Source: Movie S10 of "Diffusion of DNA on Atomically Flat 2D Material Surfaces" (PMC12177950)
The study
The authors use single-molecule fluorescence microscopy and computer simulations to examine how dye-labelled single-stranded DNA interacts with the atomically flat surface of hexagonal boron nitride (hBN), a layered crystal. There are no cells.

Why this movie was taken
It is the first of four control movies: blank buffer, Cy3 dye at 10 pM, Cy3 at 100 pM, then 7 nt DNA at 100 pM. An exfoliated hBN flake on a glass coverslip lies under buffer (10 mM Tris-HCl pH 8.0, 50 mM NaCl) with no dye or DNA added. Widefield epifluorescence, 532 nm excitation, Cy3 emission channel, shown in grey; brighter means more emitted light. Single panel. The printed clock runs from 00:00 to 00:49 (apparently min:s) over 250 frames. Scale bar 10 µm.

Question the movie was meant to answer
What signal, if any, is seen on and around the hBN surface before dye or DNA is added, and does it change during illumination?

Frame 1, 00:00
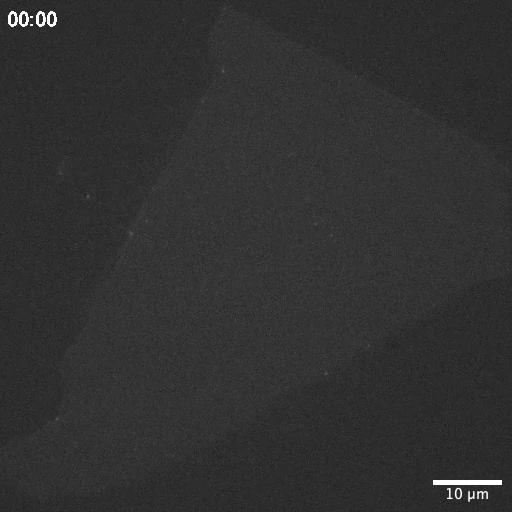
The system is an atomically flat crystal of hexagonal boron nitride (hBN) lying on glass under Tris-buffered 50 mM NaCl, kept free of dye and DNA so that the surface's own emission can be measured. In simulations, nucleobases lie flat and stack on the hBN sheet [PMC5302631]. Cy3 sticks too: in the companion movie matched to 100 pM Cy3, this flake's terrace becomes a shifting, mottled blur, with sharp fixed points mainly along its edges. Perfect hBN has a band gap near 6 eV and should not absorb 532 nm light, and pristine hBN in pure water showed no fluorescence under 561 nm light [PMC10533396]. Emission here should therefore come from rare defects, organic residues, or scattered and Raman light leaking through the filter.

At the start the surface is nearly silent. The flake emits only slightly and evenly above the glass, which outlines its straight, probably cleaved edges. Most point emitters sit on those edges, where broken bonds and trapped residue are likely; only a few lie on the interior terrace. Off the flake, an elongated pair marks an object that collects DNA in the companion DNA movie, as the flake does, so it is probably a small hBN fragment. Another point sits on plain glass, so contaminants probably contribute. One frame cannot show whether the emitters blink, bleach or move.

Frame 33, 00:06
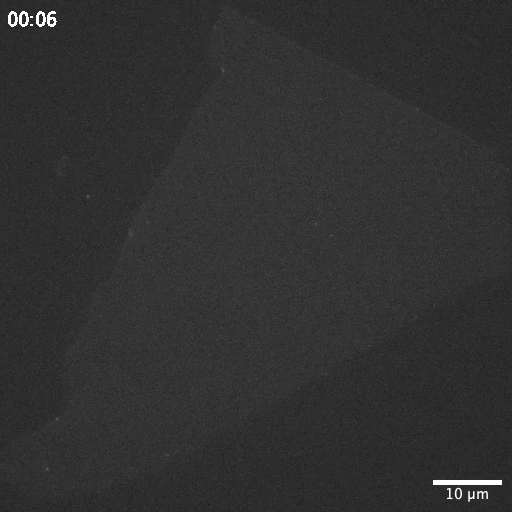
The hBN surface stays almost dark, and most of its emitters shine steadily in place, as expected for fixed defects or stuck molecules; the clearest keep their position to within a few tens of nanometres. On the interior terrace three emitters shine throughout: one farther up and, lower down, two just under 3 µm apart.

The brightest emitter, on the lower long edge, is steady until 00:06 and then drops in one step to less than half, still faintly lit. A partial step suggests at least two molecules or defects unresolved at one spot, one of which has bleached, entered a dark state or left. A second emitter on the upper edge, beside a weaker lasting one, goes dark in one step at about 00:03.

On the lower-left lobe, one spot lights for about 0.6 s near 00:02, and another appears at 00:04 and holds its place to 00:06. A stray molecule landing or a defect leaving a dark state would explain either. On glass beyond the lower edge, a weak spot shifts back and forth by about 1 µm, probably a loose contaminant. The terrace's even emission neither builds nor clearly fades, so there is no widespread adsorption or bleaching.

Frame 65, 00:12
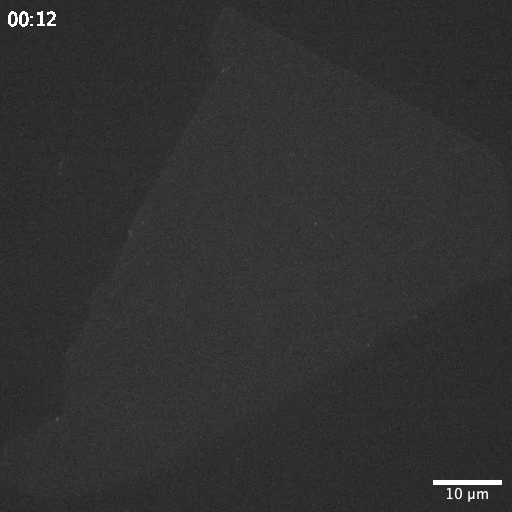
The blank hBN surface loses several emitters in discrete steps, while its three lasting interior emitters stay lit. At the lower long edge, the half-bright remnant goes fully dark by 00:07, the second step of a two-step loss, which fits two unresolved emitters bleaching or going dark in turn. The lobe emitter that lit at 00:04 is lost at once after 00:06, a visit of under 3 s. The steady emitter on plain glass disappears in one step at 00:12, so stepwise loss is not peculiar to hBN.

Other losses reverse. Where the lower-left lobe meets the left edge, an emitter drops out at 00:09 and relights at the same spot and brightness at 00:11. On the lobe's lower rim, another goes dark at 00:08, relights within a second and is lost at 00:12. Returns to one level at one spot favour blinking of single fixed emitters, though rebinding at a sticky site is possible.

On the terrace, one site flashes for 0.8 s between 00:07 and 00:08, as a stray molecule touching down or a brief defect burst would. Just inside the left edge, a weak spot relights about 0.7 µm from its earlier place, a short hop or a second source. The glow does not build.

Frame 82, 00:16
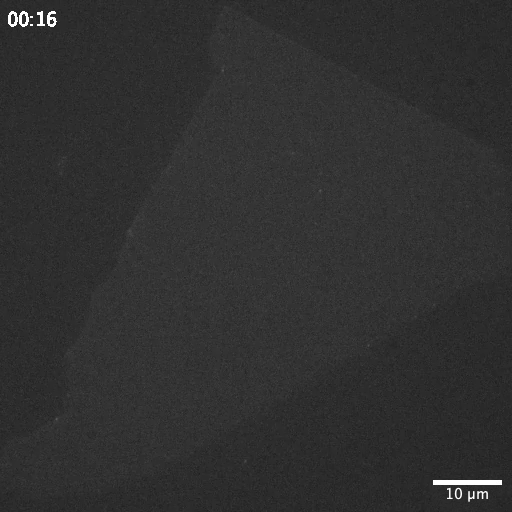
The blank hBN surface gains one clear emitter, and its older ones mostly persist. On the interior terrace a new emitter lights in one step at 00:14 and stays bright to 00:16, just under 5 µm from the brighter member of the close interior pair. That neighbour shines throughout, so the newcomer is not the same molecule after a hop; it could be a defect leaving a dark state or a molecule landing. The pair's other member dims to about half from 00:13 without going out, perhaps through a change in its local environment or unresolved fast blinking.

A weak interior emitter that had faded after 00:09 is visible again between about 00:14 and 00:15, then fades, which mildly favours blinking. The brighter lower-edge emitter, the notch emitter, the left-edge emitter and the lobe-junction emitter all stay lit in place.

Off the flake, the elongated pair keeps shining without a break, as expected for emitters fixed to a small hBN fragment, while the spot on glass beyond the lower edge flickers and shifts. The terrace's even glow does not change, so nothing is accumulating.

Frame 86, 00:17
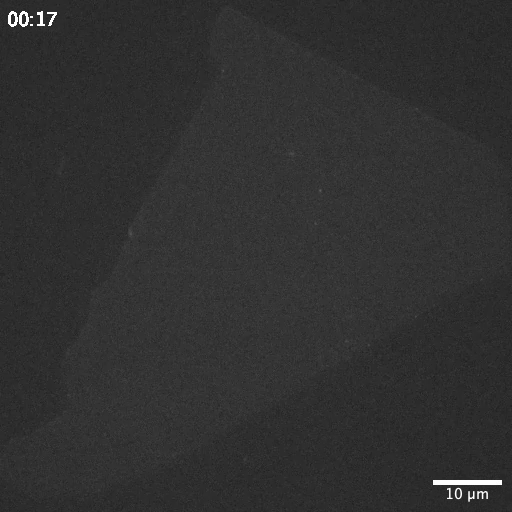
The blank hBN surface shows no general rise in activity over this second; its lasting emitters continue and two brief edge events stand out. Near the lower edge, a weak, slightly elongated spot lights about 3 µm from the persistent emitter and stays to 00:17. Both shine together, so they are separate; a molecule that lands and shifts slightly, or a short burst from a defect, would explain it.

Where the lower-left lobe meets the left edge, the emitter drops abruptly to its background level in the last two frames, as it did at 00:09. Because it came back that time, another dark state is likelier than bleaching, but this interval shows no return.

On the interior terrace, the emitter that lit at 00:14 stays bright, and the brighter member of the close pair shines just under 5 µm away, as before. The pair's other member is at its dimmest, while the emitter farther up strengthens modestly in place. These fixed positions fit defects or firmly stuck residue. The terrace's even glow stays unchanged, so nothing is accumulating.

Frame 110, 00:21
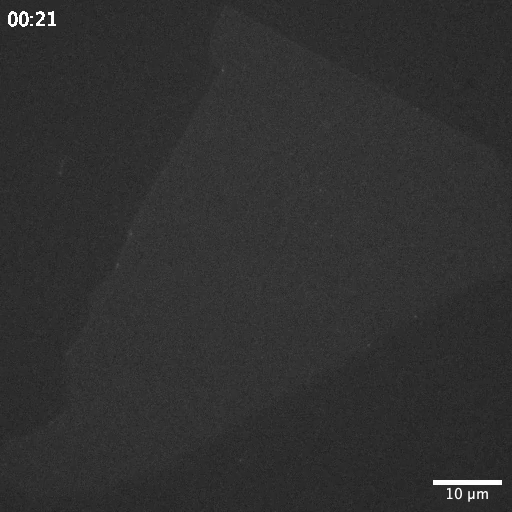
The hBN surface's fixed sites are reused: two emitters that had gone dark relight at their old positions. Where the lower-left lobe meets the left edge, the emitter returns in the first frame of the interval at its former brightness, stays lit to 00:20 and then goes dark again. Its repeated return to one level favours a single blinking emitter over new molecules, although a sticky edge site could look alike. On the lower long edge, the brightest early emitter, dark since 00:07, relights for about 0.8 s at 00:18, at roughly half its first brightness. At least one source there had therefore been dark rather than destroyed, unless a new molecule bound the same spot.

On the interior terrace, the dimmed member of the close pair regains its brightness at about 00:17, and its neighbour and the emitter farther up shine throughout. The emitter that lit at 00:14 weakens gradually and begins to flicker at 00:21.

In the last frame another left-edge site lights about 5 µm from the persistent one, which still shines, so that emitter has not hopped there. The terrace's even glow does not build, so molecules are not collecting.

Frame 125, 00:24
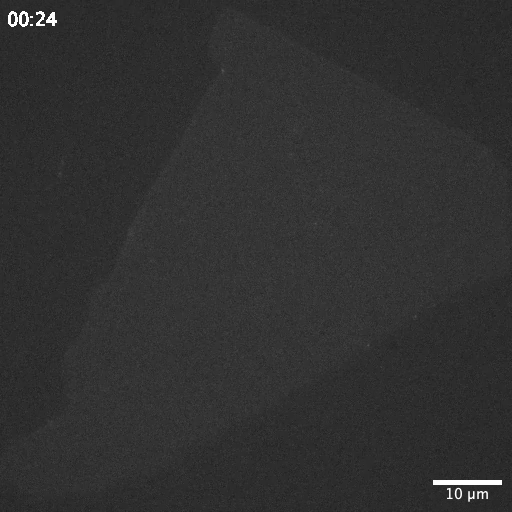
The blank hBN surface keeps its lasting emitters while short bursts come and go at other fixed sites. Where the lower-left lobe meets the left edge, the emitter shines again at its old level for about 0.8 s between 00:22 and 00:23, then goes dark. Such repeated reuse makes chance landings less likely, though a sticky edge site could still rebind contaminants.

On the interior terrace, the emitter that lit at 00:14 is now mostly weak, with one brighter flash at about 00:23. Going from steady light to intermittent flashes fits an emitter that spends more time in dark states, or one of two unresolved sources bleaching. The close pair and the emitter farther up stay lit, so they are separate sources rather than one molecule hopping.

The left-edge site that lit at 00:21 is gone after two frames, about 0.4 s, a brief visit that blinking, bleaching or desorption would explain equally well. The older left-edge emitter and the notch emitter persist unchanged. On glass, the wandering spot beyond the lower edge is last clearly seen at about 00:22. The terrace's even glow does not build, so nothing is collecting.

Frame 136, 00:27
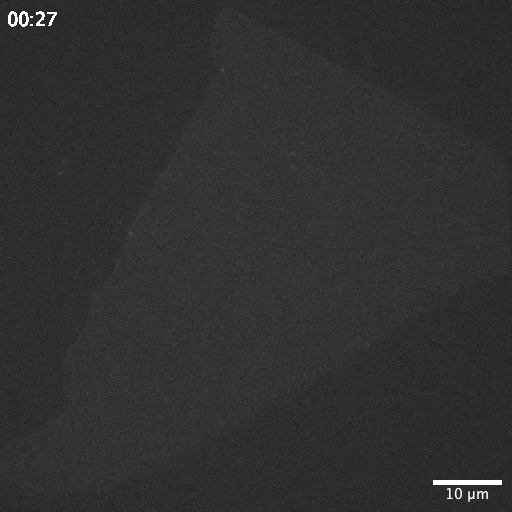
The blank hBN surface is quiet: its fixed emitters persist and no material builds up. On the interior terrace, both members of the close pair, just under 3 µm apart, shine almost throughout, and only in the last frame does the brighter one sink close to background. A loss of one frame cannot be told from a very short dark state, and is far too brief to call bleaching.

Farther up the terrace, the lasting emitter stays in place, and by 00:26 a weak, smeared patch lights a little under 2 µm from it for less than a second. The two overlap in time, so they are separate. The smear suggests a molecule that shifts during the exposure, as a weakly held dye or contaminant would, but the patch is close to noise.

The left-edge, notch and upper-edge emitters persist, as do all three lasting emitters along the lower edge and the elongated pair off the flake. With so many sources steady, the background now behaves more like a fixed map than a changing population. The terrace's even glow is unchanged.

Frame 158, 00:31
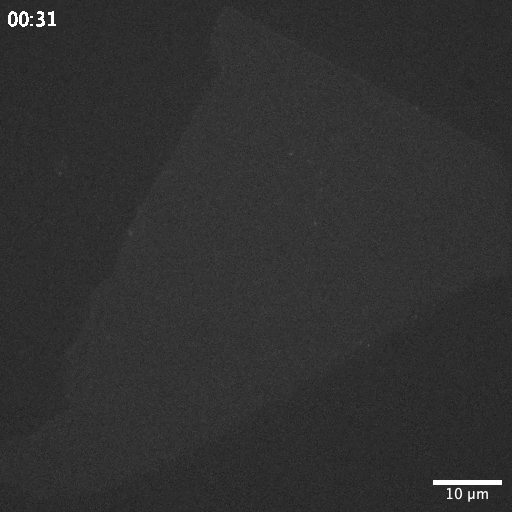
The blank hBN surface loses one of its most lasting emitters in a single step. The emitter at the upper notch, lit almost without interruption since the start, falls at 00:30 within two frames to a faint trace and stays down to 00:31. A one-step loss suggests one emitter or a very few; after 30 s of light bleaching is likely, but other sites here have relit, so a dark state remains possible.

At almost the same time, a site on the upper edge shines from 00:29 to 00:31, about 3 µm from the upper-edge emitter that has been lit since the start. Both are on together, so they are separate sources. A visit of under 2 s fits a stray molecule caught at the edge or a brief defect burst. The brighter lower-edge emitter dips almost to background for two frames at 00:30 and recovers in place, a clear short dark state.

In the interior, the close pair and the emitter farther up stay lit, and the site that first shone at 00:14 is again weakly visible. The terrace's even glow stays unchanged, so nothing is accumulating.

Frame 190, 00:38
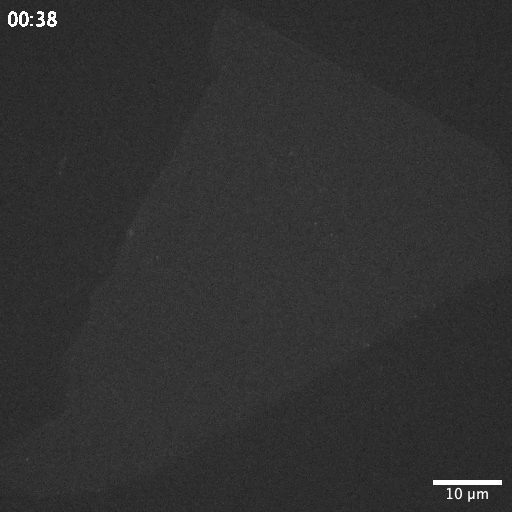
The blank hBN surface loses another long-lived emitter and shows one isolated visit. On the upper edge, the emitter lit since the start dims at 00:32 and is gone by 00:33. A loss after half a minute of light, without return here, fits bleaching, though a long dark state is possible.

On the interior terrace, both members of the close pair and the emitter farther up stay in place; the pair's brighter member disappears for only a single frame at 00:36. So short a gap, about 0.2 s, with return at the same spot favours a brief dark state of one fixed source over desorption and rebinding.

On the lower-left lobe, a new spot lights abruptly at 00:36 and holds still to 00:38. It could be a defect leaving a dark state or a stray molecule landing. On the lobe's lower rim, a weak emitter lights from 00:32 about 0.7 µm from where one was lost at 00:12, so that stretch of edge offers more than one emitting site. A spot just inside the left edge is close to noise. The terrace's even glow does not build, so nothing is accumulating.

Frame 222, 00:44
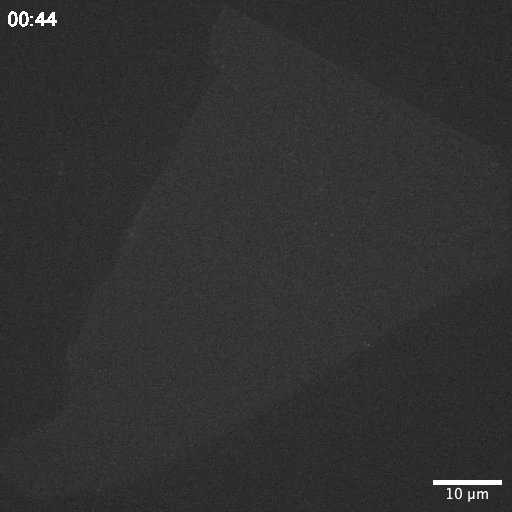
The blank hBN surface keeps its lasting interior emitters, and one of them changes brightness without going out. Of the close pair just under 3 µm apart, one member falls to about half brightness from 00:40 to 00:42 and then recovers in place, while the other stays lit throughout. A partial dip at a fixed spot fits rapid unresolved blinking or a local change such as nearby charge. It does not look like alternation between two sites, so nothing suggests a molecule hopping from one to the other.

The emitter farther up the terrace stays lit. The interior site that first shone at 00:14 strengthens again from about 00:42 and is clearest near 00:44, at the same spot, so this is reuse of an old site rather than a new one. Near the upper corner, an edge site that has flickered since the start brightens repeatedly.

The lobe spot that lit at 00:36 is lost in one step at 00:38, after under 3 s; bleaching, a dark state or desorption would all fit. The left-edge and lower-edge emitters persist. The terrace's even glow stays steady, so nothing is accumulating.

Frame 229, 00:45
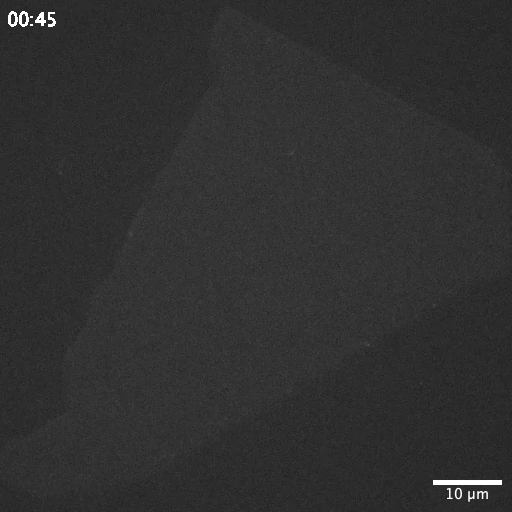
The blank hBN surface hardly changes over this second, and no lasting gain or loss of an emitter is visible. In the interior, both members of the close pair stay lit, weakening together in the last frame without going out. Their drop is within the frame-to-frame variation of such faint sources, so it does not need a shared cause.

The interior site that first shone at 00:14, brighter around 00:44, fades again to near background by 00:45. It has now flared and faded several times at one spot, which fits a blinking fixed emitter better than a series of chance landings.

The emitter farther up the terrace, the left-edge emitter and the three lasting lower-edge emitters all stay lit in place, as does the elongated pair off the flake. The even glow is unchanged, so nothing is accumulating.

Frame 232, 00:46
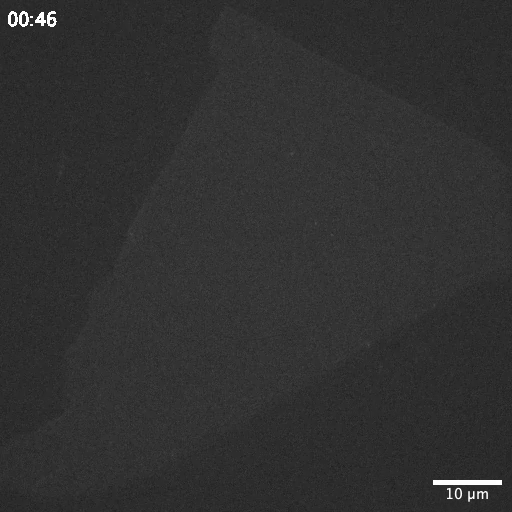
The blank hBN surface does not visibly change during this half second, which supports reading its main emitters as fixed sources. Both members of the close interior pair are lit, and neither had fully gone out before, so their clearer appearance at 00:46 is recovery from a faint moment rather than relighting from the dark. Just under 3 µm apart and lit together for most of the recording, they cannot be one molecule hopping.

Defects with fluctuating charge or firmly held fluorescent residue would both behave this way. The emitter farther up the terrace, the left-edge emitter, the lower-edge emitters and the elongated pair off the flake keep shining in place. The terrace's even glow does not build, so nothing is accumulating.

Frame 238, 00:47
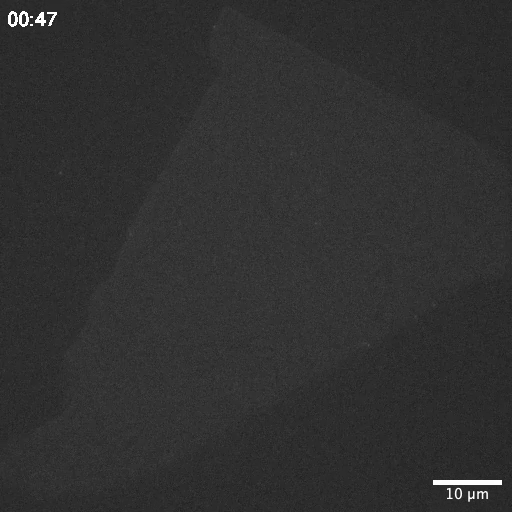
The blank hBN surface loses one member of its close interior pair in a single step. That emitter, lit since the start, is at its usual level at the beginning of the interval and falls to background at about 00:46, staying dark to 00:47. An abrupt one-step loss with no intermediate level fits a single emitter bleaching, entering a dark state or desorbing, and this interval shows no return. Its neighbour, just under 3 µm away, dims to about half for two frames and recovers in place, so the two behave independently.

The left-edge emitter dips and then flares for a single frame before dropping back, which suggests intermittent emission from a fixed source, although a stray molecule touching down there would look similar. Near the upper corner, the edge site that has flickered since the start brightens once more.

The emitter farther up the terrace fades for one frame and recovers, and the lower-edge emitters stay lit. The terrace's even glow is unchanged, so nothing is accumulating.

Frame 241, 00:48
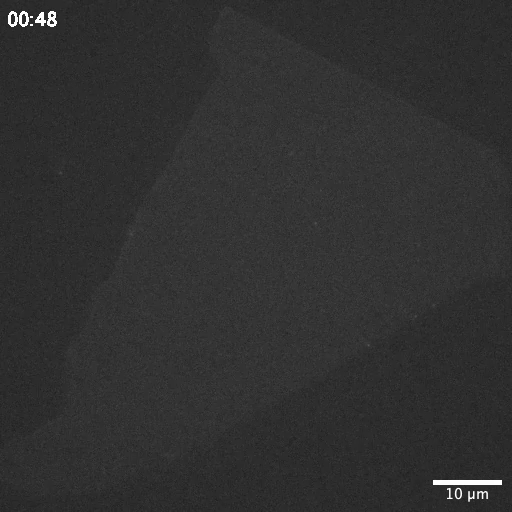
The blank hBN surface continues unchanged through this interval of under a second, with no emitter clearly gained or lost. In the interior, the surviving member of the close pair stays lit and is bright at 00:48, while its partner, lost at 00:46, remains dark. The longer the partner stays off, the more likely bleaching or desorption becomes, though less than two seconds is too short to decide.

The left-edge emitter and all three lasting lower-edge emitters, two of them about 3 µm apart, stay lit in place with only small fluctuations. The flickering site near the upper corner is still visible, and a weak emitter holds its place on the lower rim of the lobe. The emitter farther up the terrace is weaker but present. The elongated pair off the flake persists, and the terrace's even glow does not build, so nothing is accumulating.

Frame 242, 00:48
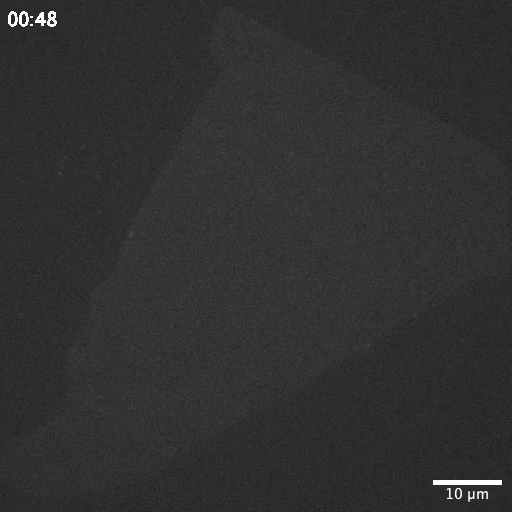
The blank hBN surface shows one change in this single frame step of about 0.2 s: the surviving member of the close interior pair drops from bright to background. Its partner has been dark since 00:46, so both sites are now off. The survivor went out once before for a single frame and came back, so a very short dark state is the likelier reading, but one frame cannot exclude bleaching or desorption.

The emitter farther up the terrace stays lit, which shows that the loss is local rather than a dimming of the whole field. The left-edge emitter and the lower-edge emitters also remain in place, two of the latter slightly weaker within their usual fluctuation. The elongated pair off the flake stays lit.

The terrace's even glow is unchanged, so nothing is collecting on the crystal.

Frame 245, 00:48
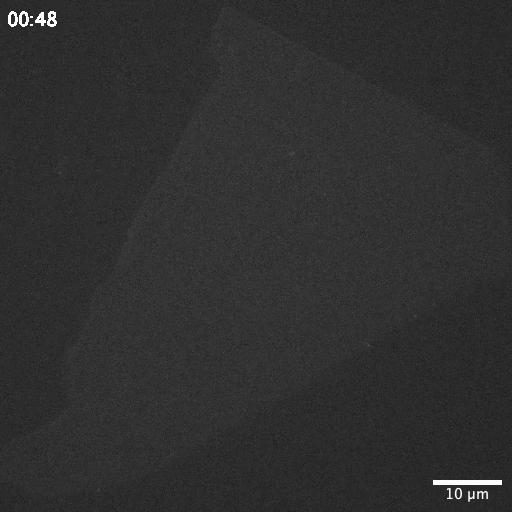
The blank hBN surface recovers one emitter and gains a brief one over about half a second. The surviving member of the close interior pair, dark for one frame, relights at the same spot, somewhat dimmer. A gap of about 0.2 s makes a short dark state much likelier than bleaching, and rebinding of a rare molecule at that spot so quickly is improbable.

A different interior spot lights for all three frames, nearly 8 µm from the upper-terrace emitter and under 1 µm from the site that first shone at 00:14. It is well separated from the close pair, more than 4 µm away, so it is not one of them. It could be a stray molecule touching down or a second source near the older one.

The upper-terrace emitter is slightly stronger in place, and the left-edge emitter, the lower-edge emitters and the elongated pair off the flake stay lit. No travel between sites is seen, and the terrace's even glow does not build, so nothing is accumulating.

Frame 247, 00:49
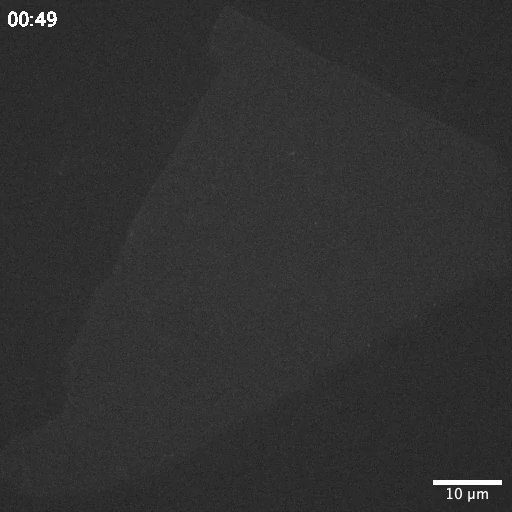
The blank hBN surface keeps its few fixed emitters over these two frames, near the end of the recording. In the interior, the brief spot that lit half a second earlier is lost at once, after about 0.6 s, as a passing contaminant or a short defect burst would be. The surviving member of the close pair goes dark for one frame and is back at 00:49, at its old position more than 4 µm away. It had already shone alongside the brief spot, so this is not a hop between the two. It is the second single-frame gap within a second, which favours fast blinking of one fixed source.

The upper-terrace emitter, the left-edge emitter and the three lower-edge emitters, two of them about 3 µm apart, stay lit in place. The elongated pair off the flake also persists. The terrace's even glow is unchanged, so after nearly 50 s of light nothing has accumulated.

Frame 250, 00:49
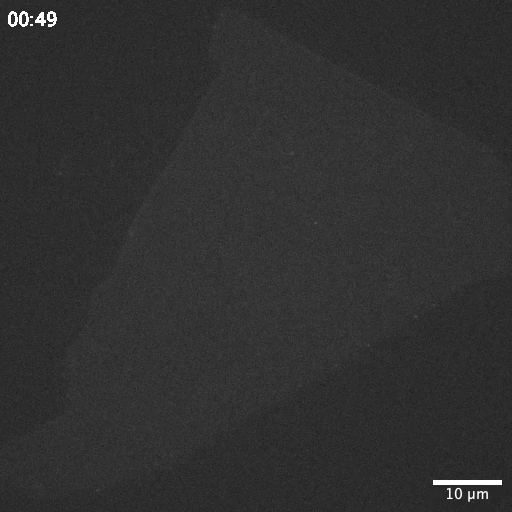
The blank hBN surface ends the recording darker than it began, with fewer point emitters on the same even glow. The survivor of the close interior pair is bright at 00:49, at the place it has held since the start, while its partner, lost at 00:46, stays dark. The upper-terrace emitter, just under 11 µm away, is steady and slightly elongated, perhaps two unresolved sources or a scrap of residue. The left-edge emitter brightens for a single frame, and the lower-edge emitters stay lit without visible travel between them.

Over almost 50 s, clearly lit spots fell from about 14 per frame to about 6, mostly along the edges. Several long-lived emitters vanished in single steps, as bleaching of single fluorophores or defects would produce, while few lasting ones appeared. The terrace's glow fell by only about 3% relative to glass, so it is not a bleaching film of dye. Fixed defects or firmly stuck residue fit this sparse, slowly depleting background, although some brief visits could be stray molecules. Any dye or DNA signal must exceed it.

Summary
This is a cell-free control: an hBN crystal on glass under plain buffer. Perfect hBN should not absorb 532 nm light, and pristine hBN in pure water was dark under 561 nm light [PMC10533396], so point emission probably comes from rare defects or stuck fluorescent residue. Over 49 s the surface stayed almost dark. The terrace's even glow fell by only about 3% relative to glass, while clearly lit spots fell from about 14 per frame to about 6.

Many losses were steps. The brightest lower-edge emitter halved at 00:06 and was dark by 00:07, relighting only briefly at 00:18. A spot on plain glass went at 00:12, the notch emitter at 00:30, an upper-edge emitter by 00:33 and one of a close interior pair at 00:46. Its partner and the upper-terrace, left-edge and three lower-edge emitters lasted to the end. The lobe-junction emitter blinked, going dark at 00:09 and relighting at 00:11, 00:17 and 00:22. Brief visits of 0.4–3 s also occurred. Most emitters stayed still, but one spot on glass wandered by nearly 2 µm until about 00:22.

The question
Before dye or DNA is added, hBN gives a weak, steady glow plus a sparse set of fixed emitters, mostly along its edges. Illumination depletes them: some blink, several are lost in single steps, and few lasting ones appear. The frames at 00:00, 00:12, 00:31 and 00:49 show this best.

The movie answers the question well for amount and change, but not for source. The match to the blank is supported: the companion movies show the same flake, sites lost here stay dark in the next movie, and 100 pM Cy3 turns the terrace into a bright, shifting blur not seen here. The next movie, matched to 10 pM Cy3, looks equally dark, so brightness alone cannot separate the two. Cy3 pinned at edges can also look sharp.

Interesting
1. Emitters disappear in steps during illumination. Bleaching of single molecules of organic residue is a likely cause; in another hBN study 532 nm light bleached organic emitters at sites not covered by hBN [PMC12951557]. I am confident of the losses, less so of the cause. Clean the flake with oxygen annealing, then compare spot number, spectra and lifetime under light against controls kept dark.

2. Lasting emitters gather along the edges. Broken bonds or trapped contaminants could emit there, and might also capture DNA. Confidence is moderate because spots are few and only one flake is shown. Map emitters per edge length and terrace area across many flakes, with AFM, then add DNA. The elongated off-flake object that emits here also collects DNA in the companion movie, so it is probably a small hBN fragment rather than glass contamination.

3. The terrace glows steadily with almost no bleaching. Raman scattering is a good candidate: hBN's strong line near 1366 cm⁻¹ falls at about 574 nm under 532 nm light and has been recorded near 573 nm [PMC12951557], inside a typical Cy3 band. Scatter or stable defects could contribute, so this is a guess. Record a spectrum, shift the excitation wavelength, and test whether the glow scales with flake thickness.

